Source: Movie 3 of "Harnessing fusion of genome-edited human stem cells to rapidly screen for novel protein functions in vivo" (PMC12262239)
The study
The authors use PEG to fuse genome-edited human cell lines that carry different fluorescent tags at their endogenous genes, so that new combinations of tagged proteins can be imaged in one living cell. They pair endocytic and actin proteins with markers of different organelles.

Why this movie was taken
It is part of the organelle screen. Human induced pluripotent stem cells (hiPSCs) expressing AP2-RFP and ArpC3-HaloTag were fused with hiPSCs expressing Rab5-GFP. Rab5 marks early endosomes; AP2 is an endocytic adaptor complex; ArpC3 is a subunit of the Arp2/3 complex, which nucleates branched actin. Four panels, left to right: Rab5-GFP, AP2-RFP and ArpC3-HaloTag in greyscale, then the merge (Rab5 green, AP2 magenta, ArpC3 blue/cyan). The live imaging of the screen was Hi-Lo TIRF, a single plane, apparently one frame per second; the caption itself does not give the mode. The printed clock runs from 00:00 to 02:00 (2 min). Playback 8 frames/s. Scale bar 1 µm.

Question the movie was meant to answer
Where are the AP2 and ArpC3 signals relative to the Rab5 signal, and how do the three behave over time?

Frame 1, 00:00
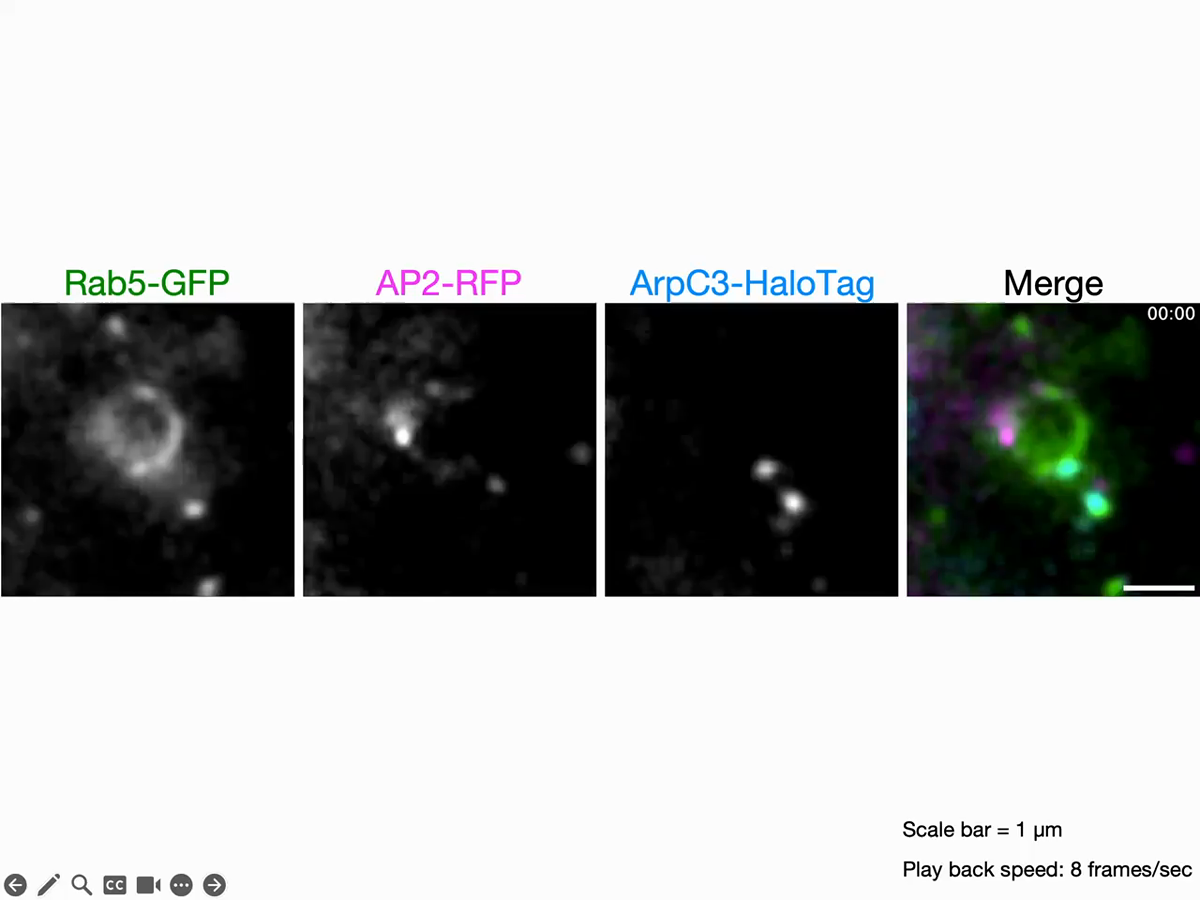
This fused human stem cell brings together three steps of endocytic traffic that normally follow one another. At the plasma membrane, AP2 links cargo to clathrin as coated pits form. AP2 normally leaves soon after scission, and Rab5 in its GTP form then directs fusion of the incoming vesicles and growth of early endosomes. Arp2/3, which contains ArpC3, builds branched actin. In other work it does so both at clathrin pits, aiding internalization, and on endosomes, where WASH activates it at subdomains that sort and pinch off recycling carriers. The movie asks which of these membranes each protein occupies here, and for how long.

At the start, Rab5 outlines an enlarged early endosome about 1.1 µm across, its limiting membrane surrounding a dimmer lumen, with smaller Rab5 endosomes nearby. ArpC3 does not coat the large endosome; it concentrates in one patch on its rim, and a second patch nearly coincides with a neighbouring small endosome. AP2 is brightest on the opposite flank of the large endosome, away from ArpC3, and a weaker AP2 spot lies about 0.3 µm from the small endosome's patch. The ArpC3 patches therefore probably mark endosomal actin, although a single plane cannot exclude coated pits lying on the plasma membrane beside or beneath these endosomes.

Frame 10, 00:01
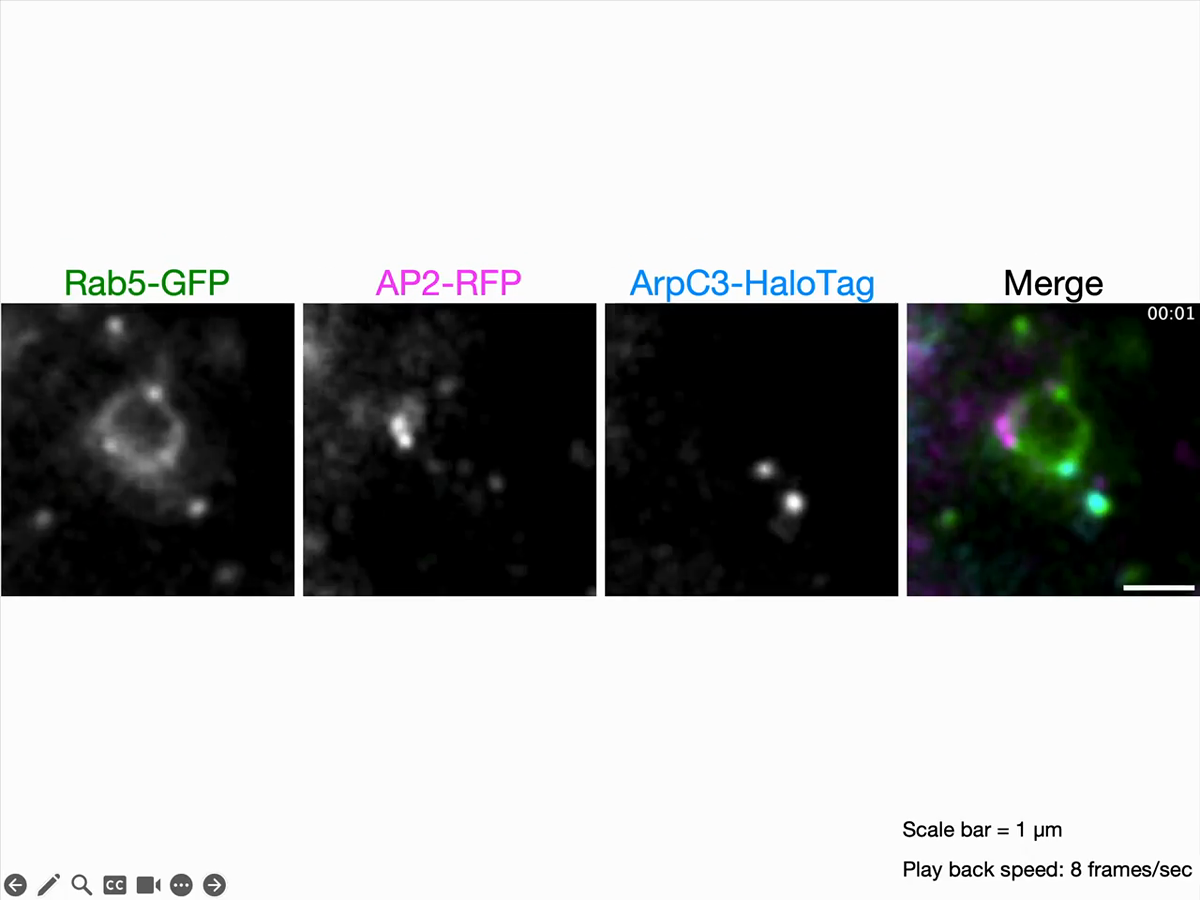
Within a second, the large endosome's Rab5 coat redistributes while both Arp2/3 patches hold their places. Rab5, previously strongest along one arc, now traces the rim more evenly and adds small bright spots: the two clearest lie within about 0.15 µm of the lower AP2 spot and on the side of the rim facing away from ArpC3, with a fainter one near the rim's ArpC3 patch. These could be Rab5 microdomains or small endosomes docking against the rim; a slight tilt or shift in depth within the thin illuminated layer would also redraw the ring, and one time step cannot separate these.

AP2 on the opposite flank resolves into two adjoining spots at the rim's outer edge, which would fit neighbouring coated pits at the plasma membrane better than a coat on the endosome. The AP2 near the small endosome weakens, but that may be flicker.

Other small Rab5 endosomes shift by roughly 0.2–0.3 µm, whereas the ArpC3-associated one barely moves. Its branched actin might restrain it, though this interval does not test that.

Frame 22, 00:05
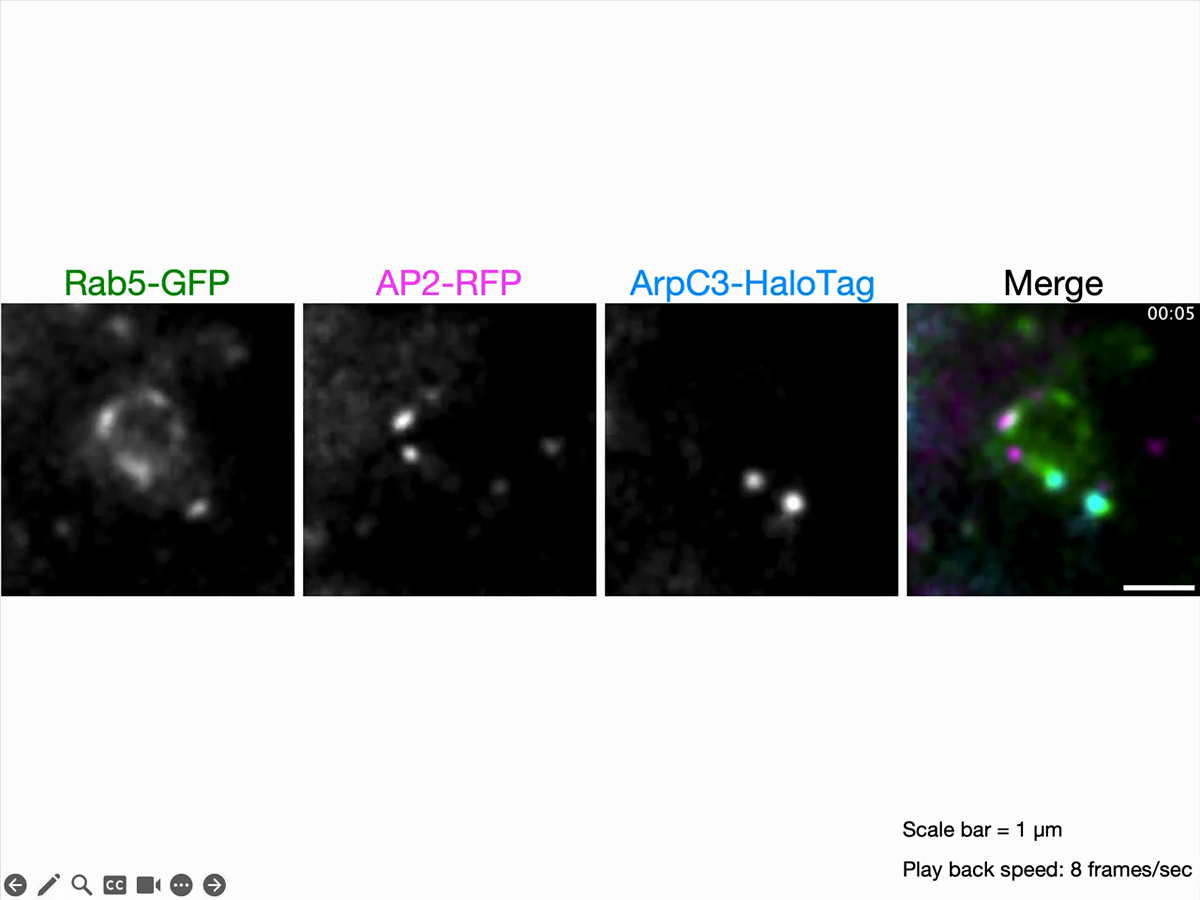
The rim's Arp2/3 patch now moves with the large endosome's membrane, which strengthens the case for endosomal actin. ArpC3 holds its place until about 00:03, then slides roughly 0.2 µm along the rim toward the AP2 side within a second and stays there. The patch on the small endosome does not move, so drift of the whole cell is unlikely. The endosome may have rolled or deformed, or actin assembly may have shifted along it.

AP2's two spots separate more gradually, from about 0.2 to 0.5 µm apart, both staying at the rim. The upper one now overlaps a concentrated Rab5 patch. This weakens my reading of them as simple plasma-membrane pits: newly arrived vesicles still carrying AP2, docked on the endosome, are also possible, though pits lying close to it remain so.

Rab5 breaks into bright segments, one beside ArpC3, while the far wall dims, perhaps through tilting. The AP2 near the small endosome persists, so its earlier weakening was flicker.

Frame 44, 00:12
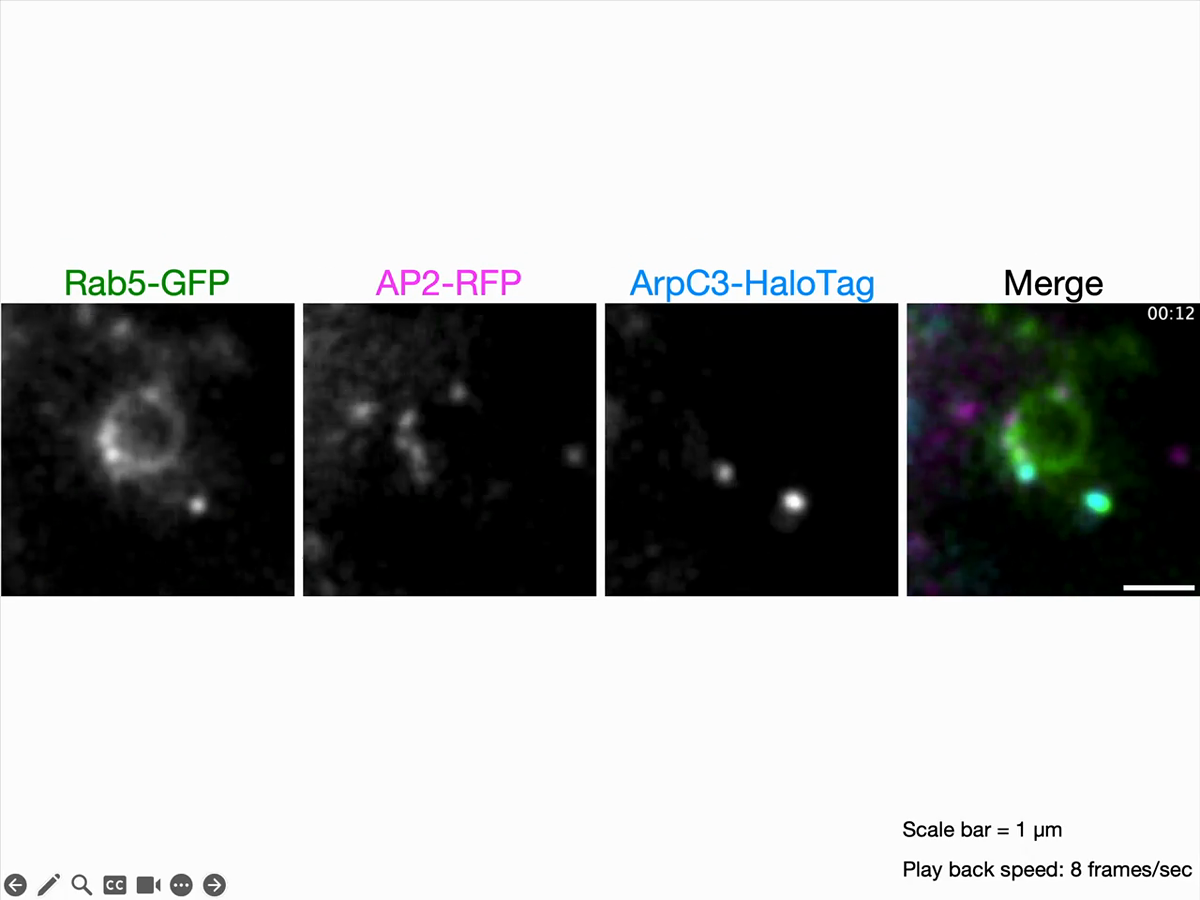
The large endosome's Arp2/3 patch advances along the rim in a burst, consistent with force acting on this membrane or with branched actin reassembling nearby. ArpC3 barely shifts until 00:07, slides about 0.2 µm by 00:08 and a further 0.35 µm toward the lower AP2 spot by 00:09, stretching as it arrives, and partly recoils by 00:10. The small endosome's patch stays put throughout, so again this is local. Motor pulling, rolling of the endosome or a burst of actin nucleation could each produce it.

AP2 is still in two or three bright spots until 00:08, then dims and by 00:12 forms a weaker, beaded chain along the Rab5-rich rim, ending at ArpC3. Such rearrangement within seconds favours mobile coated vesicles or AP2 on the endosome over stationary plasma-membrane pits, though a change in depth could dim AP2 too. Beside the small endosome, AP2 is no longer detectable, yet ArpC3 and Rab5 persist, so that actin probably does not depend on a coated pit.

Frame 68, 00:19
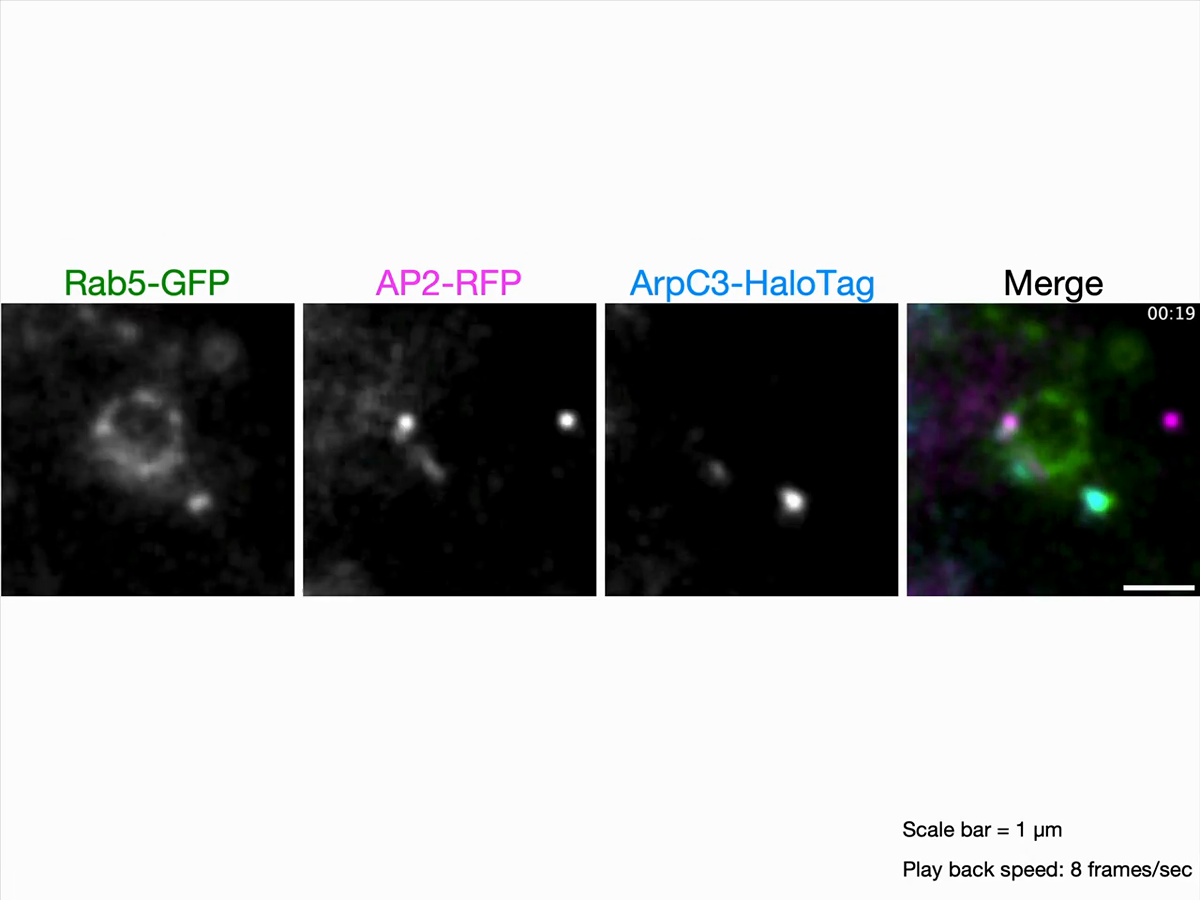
The large endosome's Arp2/3 patch moves back and forth along the rim rather than advancing steadily. ArpC3 overlaps the lower AP2 spot at 00:14, slides about 0.3 µm away toward the upper one by 00:18, then returns most of the way by 00:19, dimmer and stretched. The small endosome's patch holds still, so local pulling, rolling or actin turnover remains likely.

AP2's dimming at 00:12 was transient: two bright spots return by 00:14, about 0.8 µm apart and joined at times by a faint arc following the Rab5 rim. They barely move while ArpC3 slides between them, so AP2 and Arp2/3 are not one moving assembly. At 00:19 the lower AP2 weakens to a streak. The curved arc favours AP2 on or against the endosome, although steadier spots keep adjacent pits possible.

Rab5 briefly spreads over the lower part of the endosome around 00:15, then returns to a dimmer, beaded ring. That fits tilting or a depth change better than Rab5 loss.

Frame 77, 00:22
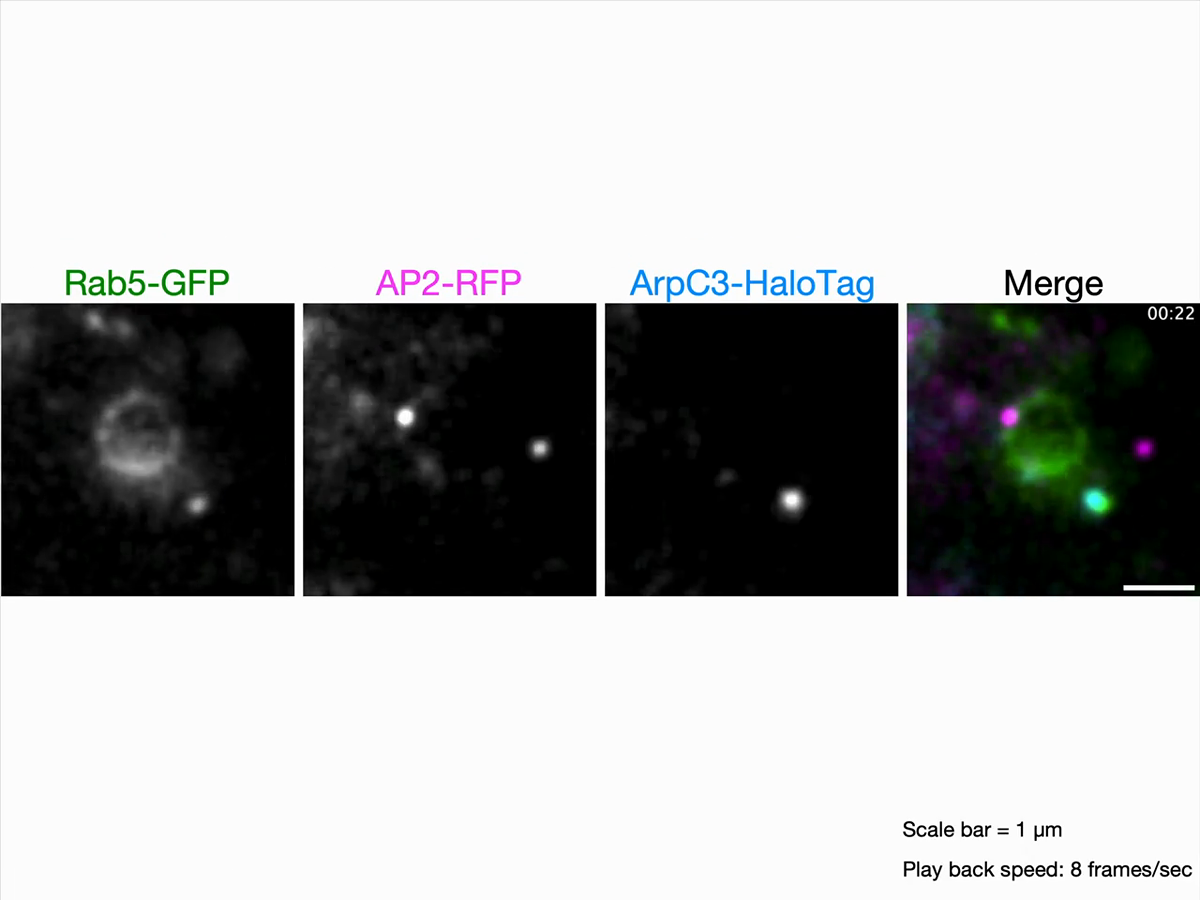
The large endosome loses most of its rim Arp2/3 and then the neighbouring AP2, while Rab5 stays. ArpC3 fades by 00:20. The lower AP2 streak gathers into a compact spot, then dims by 00:22. The Rab5 arc beside them stays bright, so this part of the endosome has probably not simply left the illuminated layer. Disassembly of branched actin and AP2 release are likelier, but AP2 has dimmed and recovered before. The upper AP2 spot and the small endosome's ArpC3 patch persist, so the change is local.

Away from these endosomes, an isolated AP2 spot with no detectable Rab5 or ArpC3 moves about 0.5 µm toward them between 00:19 and 00:22, dimming briefly at 00:21. A coated vesicle that has left the plasma membrane but not yet acquired Rab5 would fit, as would a pit on moving plasma membrane.

Rab5 forms a smooth ring at 00:20–00:21, then also crosses the lumen by 00:22, more like tilting than recruitment.

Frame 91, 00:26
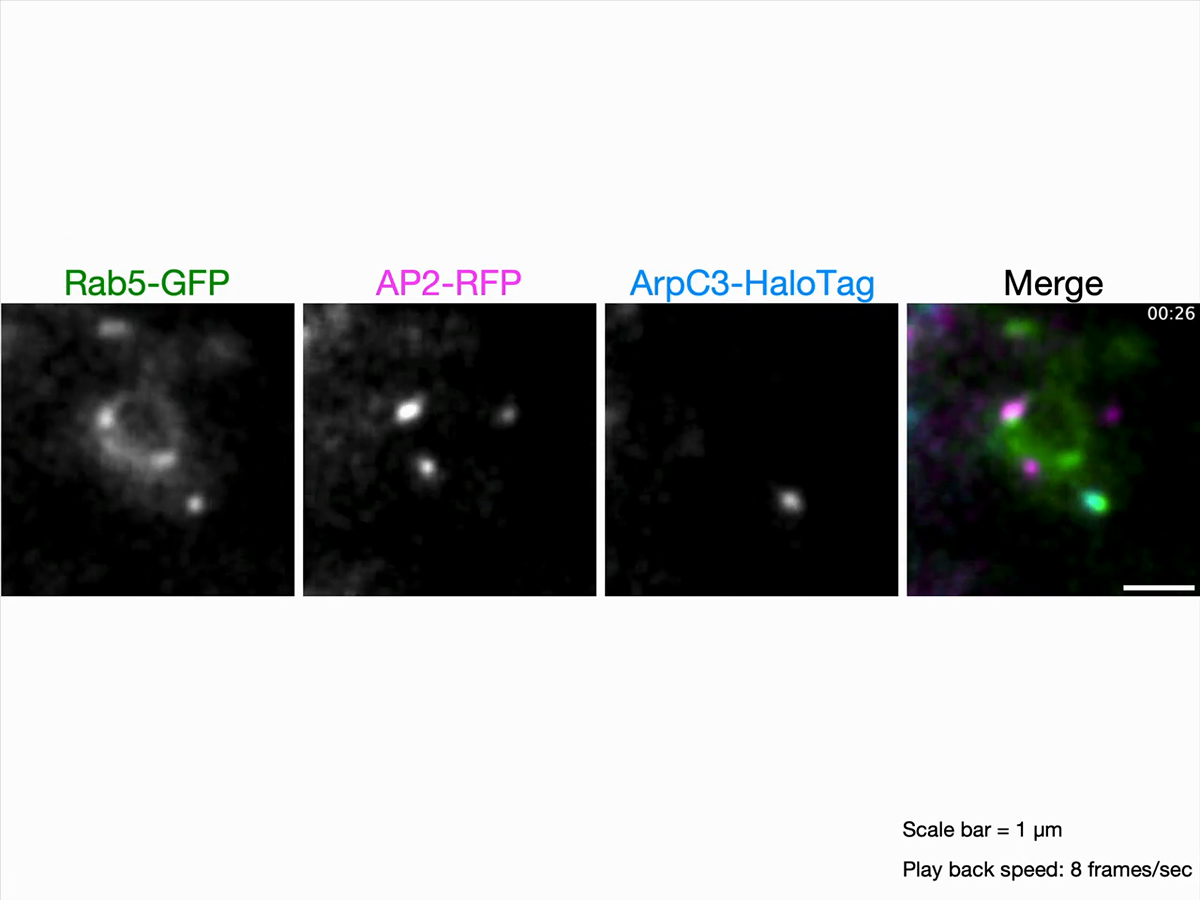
AP2 reappears on the lower rim of the large endosome without detectable Arp2/3, so it does not need branched actin to be there. The lower AP2 signal is a faint smear until 00:23, then condenses into a compact spot by 00:25, while the last trace of rim ArpC3 is gone by 00:24. My earlier suggestion that AP2 had been released there was therefore wrong, or at least not lasting; reassembly, a newly arriving vesicle or a return into the illuminated layer could each restore it.

The upper AP2 becomes a short beaded streak at 00:24, then a larger, elongated spot that nearly coincides with a concentrated Rab5 patch by 00:26. Two coated vesicles clustering at the rim would fit, but no fusion is resolved.

The isolated AP2 spot jumps about 0.3 µm toward the endosome by 00:23, then dims and drifts along its flank, still outside the rim and without clear Rab5. Such movement favours a mobile coated vesicle. The small endosome keeps its Rab5 and a dimmer ArpC3 patch, perhaps losing some branched actin.

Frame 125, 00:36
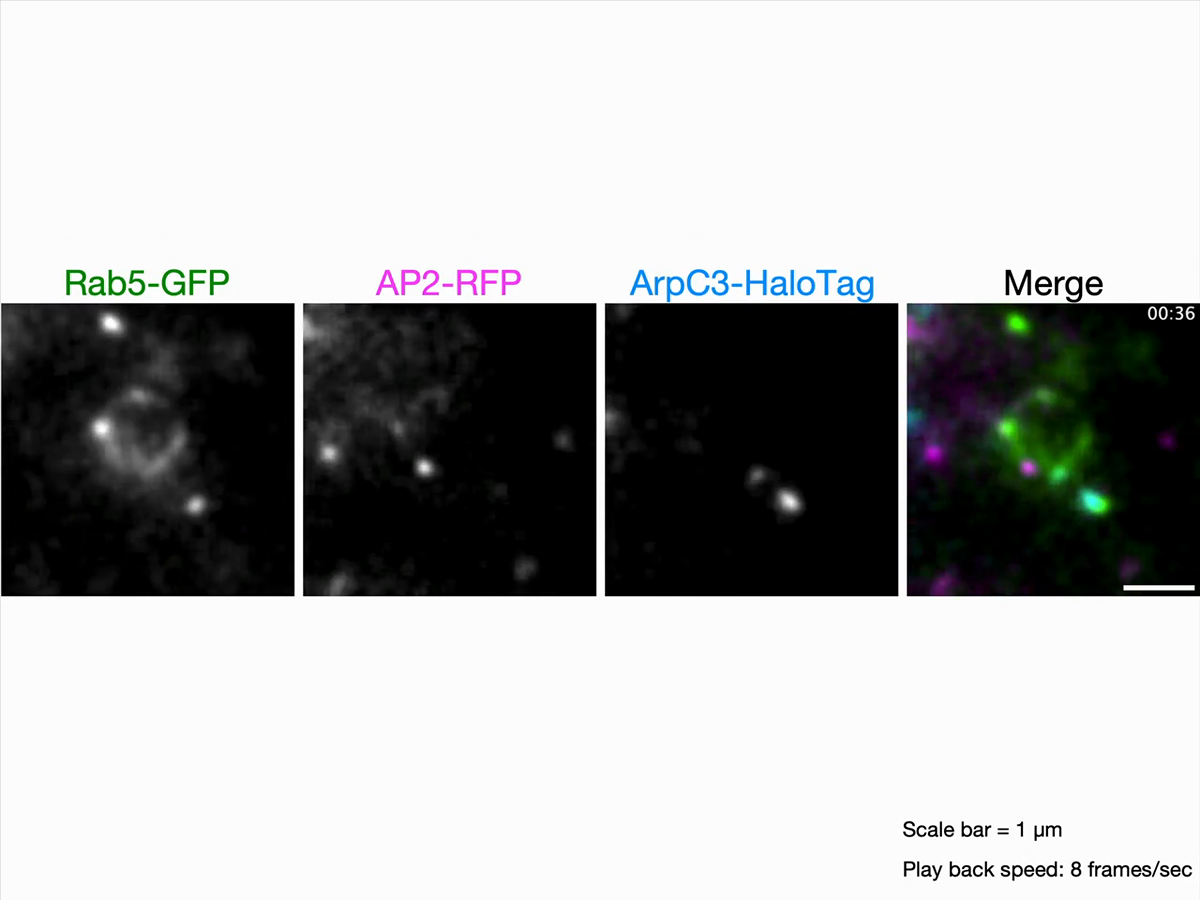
The large endosome regains branched actin at a discrete site on its rim. A new ArpC3 patch appears faintly at 00:28 on the lower rim, about 0.5 µm from the small endosome's patch, strengthens to 00:33, then dims by 00:36. Meanwhile it moves roughly 0.2 µm along the rim toward the lower AP2 spot but never merges with it. Repeated Arp2/3 activation on this membrane fits endosomal actin better than one coated pit, though a patch re-entering the illuminated layer could look similar.

The upper AP2 spot persists through 00:34 but is gone by 00:36, while the neighbouring Rab5 patch stays bright. Uncoating of a docked vesicle would fit; departure or a depth change cannot be excluded.

Other AP2 spots appear and vanish within seconds. The isolated one wavers, then a faint spot, if the same, lies about 0.9 µm farther away: no docking. The small endosome's ArpC3 is bright again, so its earlier dimming was probably fluctuation rather than lasting actin loss.

